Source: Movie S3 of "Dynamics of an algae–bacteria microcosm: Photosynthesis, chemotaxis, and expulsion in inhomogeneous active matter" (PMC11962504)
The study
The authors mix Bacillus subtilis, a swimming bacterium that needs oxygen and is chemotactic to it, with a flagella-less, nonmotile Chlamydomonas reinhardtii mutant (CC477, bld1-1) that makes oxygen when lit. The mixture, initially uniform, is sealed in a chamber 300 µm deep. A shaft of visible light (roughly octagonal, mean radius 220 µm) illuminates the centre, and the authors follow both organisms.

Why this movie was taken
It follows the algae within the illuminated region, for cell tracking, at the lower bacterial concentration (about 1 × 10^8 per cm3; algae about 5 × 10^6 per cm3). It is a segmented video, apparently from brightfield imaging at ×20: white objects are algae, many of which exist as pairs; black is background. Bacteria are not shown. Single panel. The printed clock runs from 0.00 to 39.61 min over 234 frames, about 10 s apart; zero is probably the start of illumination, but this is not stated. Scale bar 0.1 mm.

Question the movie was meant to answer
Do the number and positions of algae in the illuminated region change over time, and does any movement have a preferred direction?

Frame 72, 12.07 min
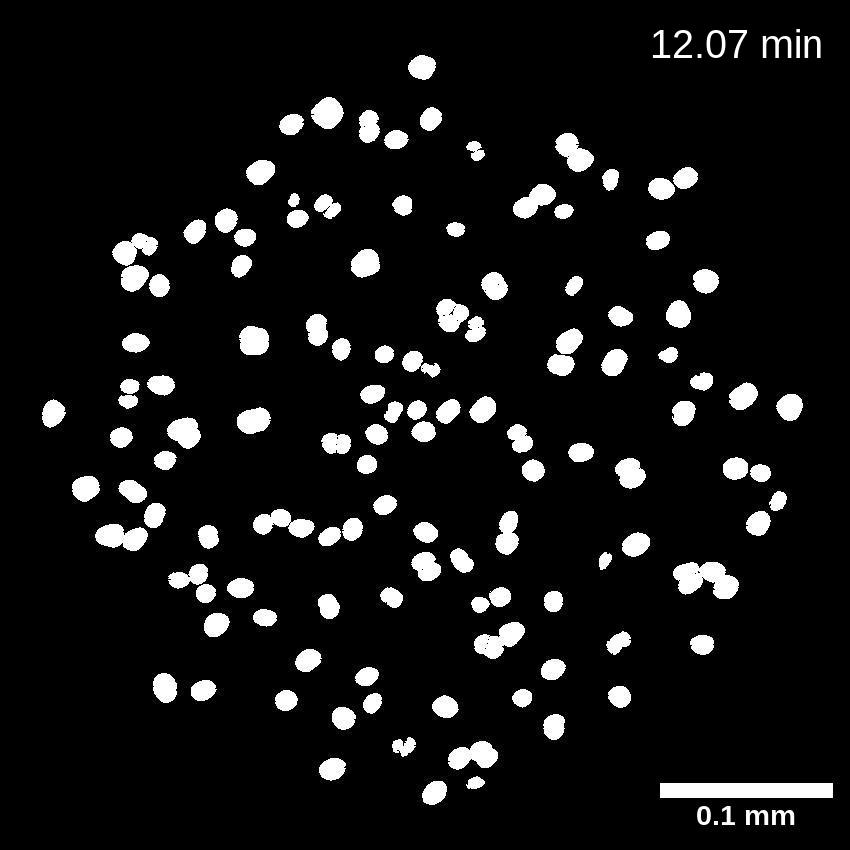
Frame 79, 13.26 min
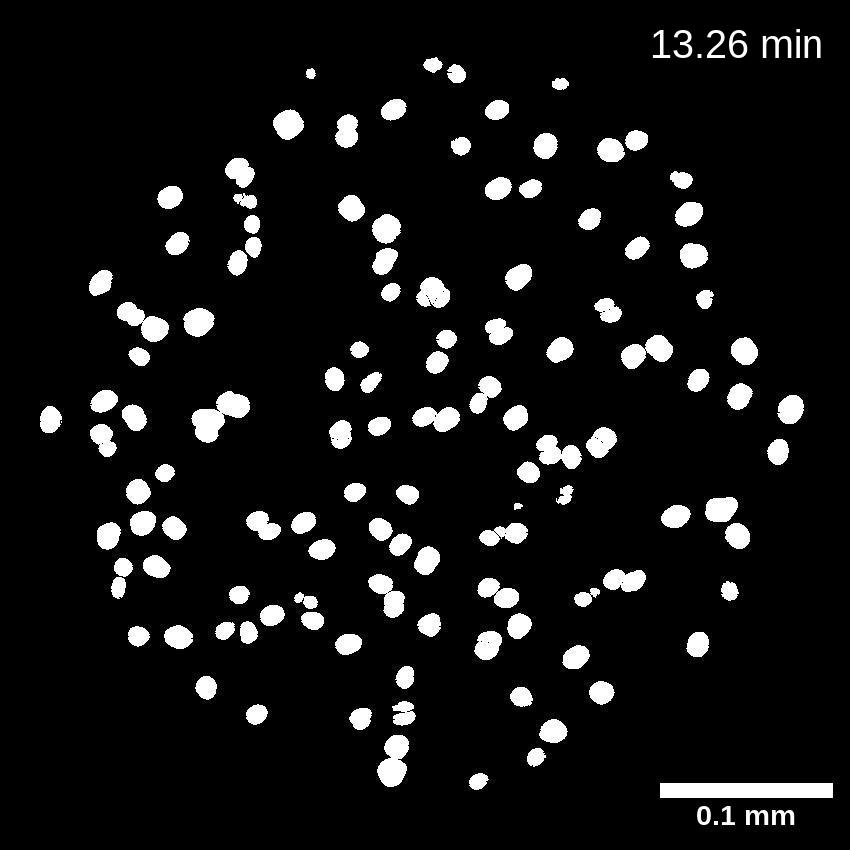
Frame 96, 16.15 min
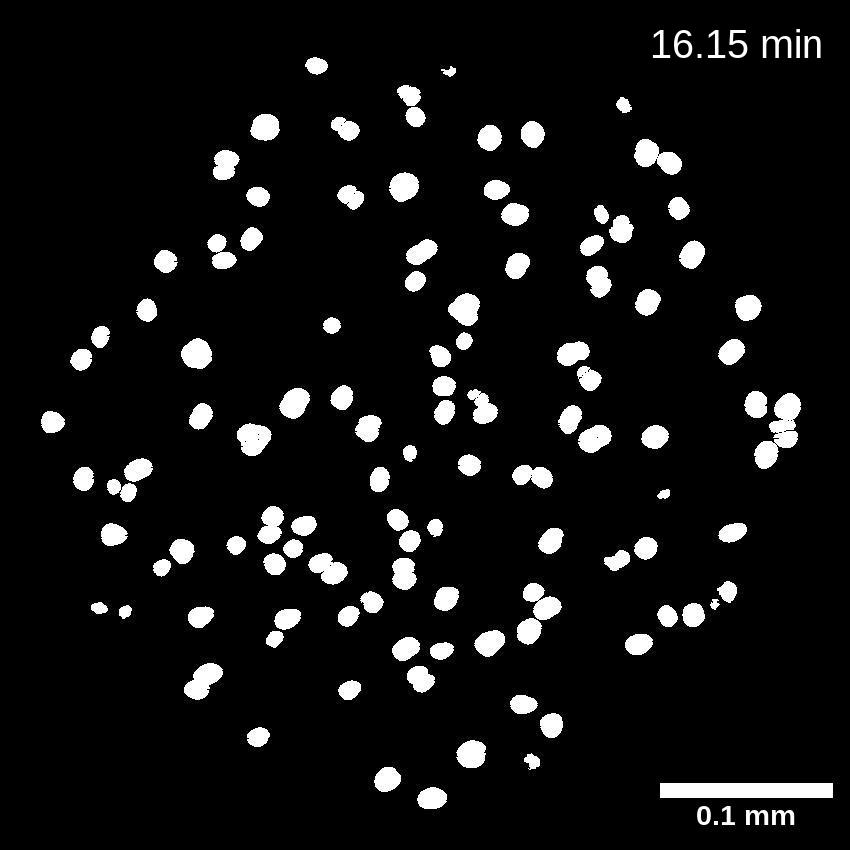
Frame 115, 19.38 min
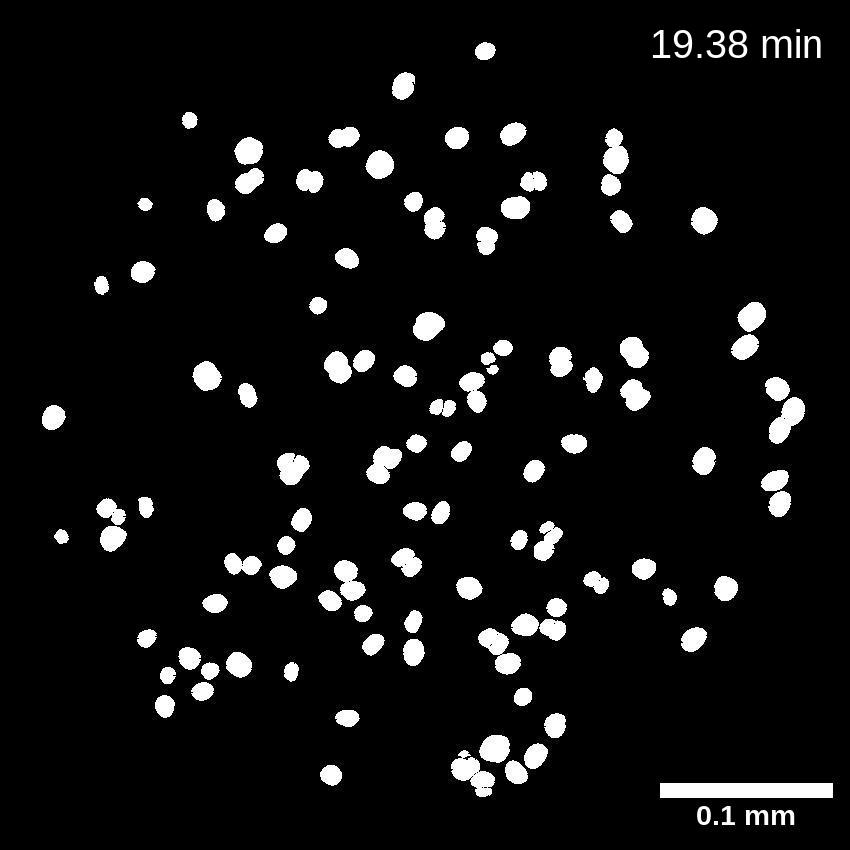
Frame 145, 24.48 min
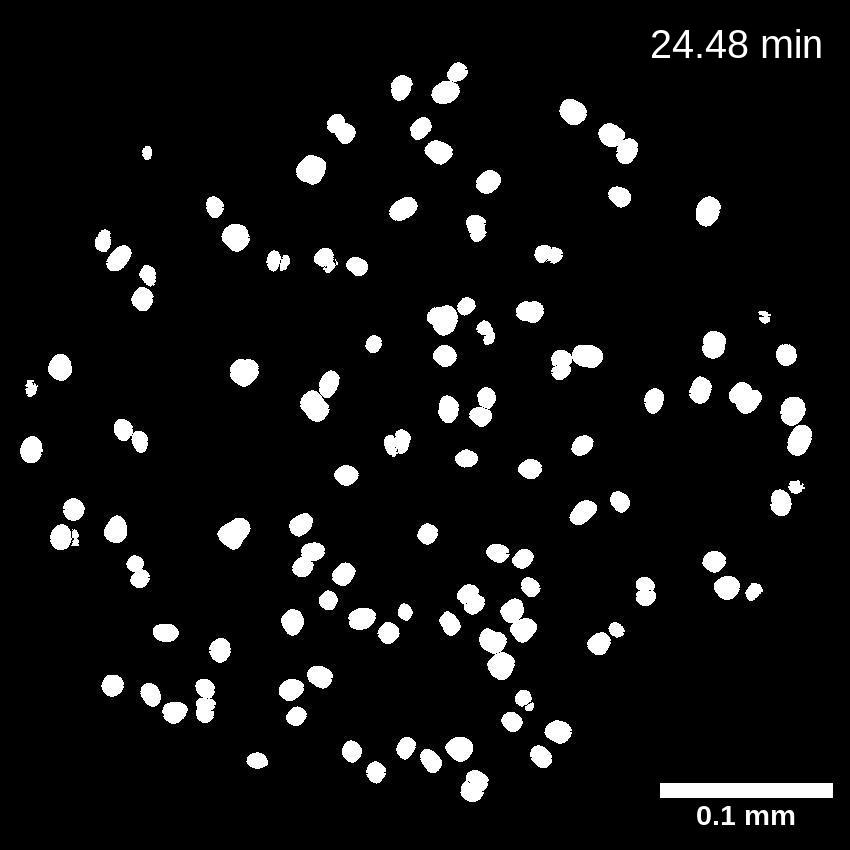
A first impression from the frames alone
Stirring dies back while many algae are still present: a possible self-limiting cycle. Seen: wandering falls from about 15 to 8 µm/min between roughly 13 and 40 min, although more than 90 algae remain and about 18 still occupy the inner 100 µm. Drift and loss stop too. If the light stayed constant, activity collapses before the oxygen source is gone. Inference: fewer algae may make too little oxygen to hold or power the bacteria, a negative feedback. Bacterial exhaustion, light damage, adhesion or global oxygen decline are alternatives.

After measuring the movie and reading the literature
Algal jostling fades; cause not shown
In one movie, the bacteria-driven jostling of algae in the lit disc peaks at about 9 to 13 minutes and then falls roughly threefold by 40 minutes, in step with the rise and fall in bacterial numbers that the paper plots, but the movie cannot show whether the loss of algae helps to cause the fade.

The cause of the fade cannot be settled from these movies: none shows oxygen or bacterial speed, and none holds algal number fixed. One test of the simplest explanation also came out against it, as described below.

What is seen is clear. The algae cannot swim, so their wandering reports how hard the bacteria stir the water. In the one movie that can be tracked, effective diffusivity rises from 0.33 to 0.75 um2/s at 9-13 minutes and then declines at all five following steps to 0.25, a threefold fall (95% range 2.4 to 3.8). About 94 algae remain, some 15 near the centre. But this is a return to about the starting level rather than a collapse, and algae are still being lost at 2.6% per minute between 30 and 35 minutes. At seven places the picture jumps while the clock runs on; roughly 7 minutes may be missing, so late times are uncertain.

The likeliest proximate cause is that the bacteria disperse. Over all eight segments, stirring correlates at 0.92-0.96 with the bacterial numbers of Fig 6 and the fluorescence of Movie S1, and at 0.21 with algal count. In Movie S1 algae also hold their places better late than early. Fig S1 shows that algae without bacteria hardly move.

Several results speak against taking this further. Bacteria are denser at the centre than at the edge, yet I found no matching gradient of stirring: the ratio is 1.09, range 0.88 to 1.34 near the peak. The paper's own inset does show a gradient. In Movie S2, with more bacteria, no lasting fade is visible. And over the six declining segments alone, algal count predicts stirring as well (0.99) as bacterial number does (0.97), so the first reader's feedback is not excluded.

It is not favoured either. The paper already reports that bacteria return nearly to uniform density while half the algae still make oxygen. Its model contains the loss of algae and still predicts too slow a return, so it proposes bacterial adaptation or falling oxygen output. Its supplement adds that bacteria alone at this density stop swimming in 20-25 minutes. No second cycle appears in 40 minutes here or 55 minutes in Movie S1.

What is left as new is small: the full time course of algal stirring, whose published version stops at 30 minutes. The nearest independent paper opened reports weaker tracer motion as bacteria run out of oxygen. Holding the algae in place while measuring oxygen and bacterial speed would test the feedback.

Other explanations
1. Negative feedback from loss of algae (the finding's reading): contributes with probability about 0.25; main cause about 0.1. For: D tracks algal count at 0.99 over the 6 declining segments, though any two steady declines would. Against: full-course r is 0.21; but the early low D has its own reason (bacteria have not yet arrived), so this is weak evidence. The paper's ABC model contains this feedback and still predicts too slow a bacterial decline. A delayed effect is not excluded. 'Cycle': 0 recoveries seen in 40 min of S3 or 55 min of S1 fluorescence.
2. Oxygen decline in the sealed chamber with loss of motility: contributor about 0.35. For: supplement, bacteria at 1e8 per cm3 without algae stop in 20-25 min; D per bacterium drops late on the printed clock. Against: that drop vanishes with the estimated gap correction.
3. Bacterial adaptation to oxygen, weakening attraction: about 0.4 as a reason the bacteria leave. A fitted assumption in the paper (Fig 6), not measured.
4. Falling photosynthesis or light damage: about 0.1. The paper suggests falling oxygen output; against damage, light below growth-chamber power.
5. Adhesion or survivor bias: about 0.15, minor. Parked share 7.5% to 20%, but parked number 12-20 without steady growth; BSA and PEG used.
6. Tracking or clock artefact as sole cause: below 0.05. Link fractions 0.85-0.87 throughout the decline, three lag choices agree.

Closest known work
PMC11962504 (source, opened): same experiment; reports bacterial rise and fall with half the algae left and discusses why. Left as new: only the complete 40-min time course of algal stirring, and the splices in S3.
PMC9145994 (opened, passages read), nearest independent paper: in a closed channel, tracers in a bacterial suspension are stirred less as oxygen is used up and activity decays. Same: passive objects as gauge of fading activity. Differs: no algae or light; per-cell activity changes rather than bacterial number.
PMC5516866 (opened, passages read): B. subtilis aerotaxis follows the relative oxygen gradient and weakens at high oxygen; no algae, no stirring.
PMC8633776 (not opened, search abstract only): oxygen-controlled aggregation of motile Chlamydomonas; no bacteria.

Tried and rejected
My earlier draft argued that similar D at 205 and about 110 algae refutes the feedback; withdrawn, because early on the bacteria had not yet gathered. It also claimed that D is a linear gauge of bacterial number; withdrawn after the radial test found no gradient and because D per bacterium depends on the gap correction. Localisation noise: rejected, MSD extrapolates to nearly zero and three lag choices agree. Slowing within single tracks: first and second halves do not differ clearly (first version in a check failed on zeros). Crowding: both the most and least crowded stages have low D. S2 overlap detector first picked up bacterial texture, redone more strictly. S2 is not a clean control: disc fluorescence falls 7-fold without a clear rise in overlap, which goes against a simple link between bacterial number and stirring there, although its absolute numbers stay high in Fig 3C. Searches in checks found nothing closer than the source.

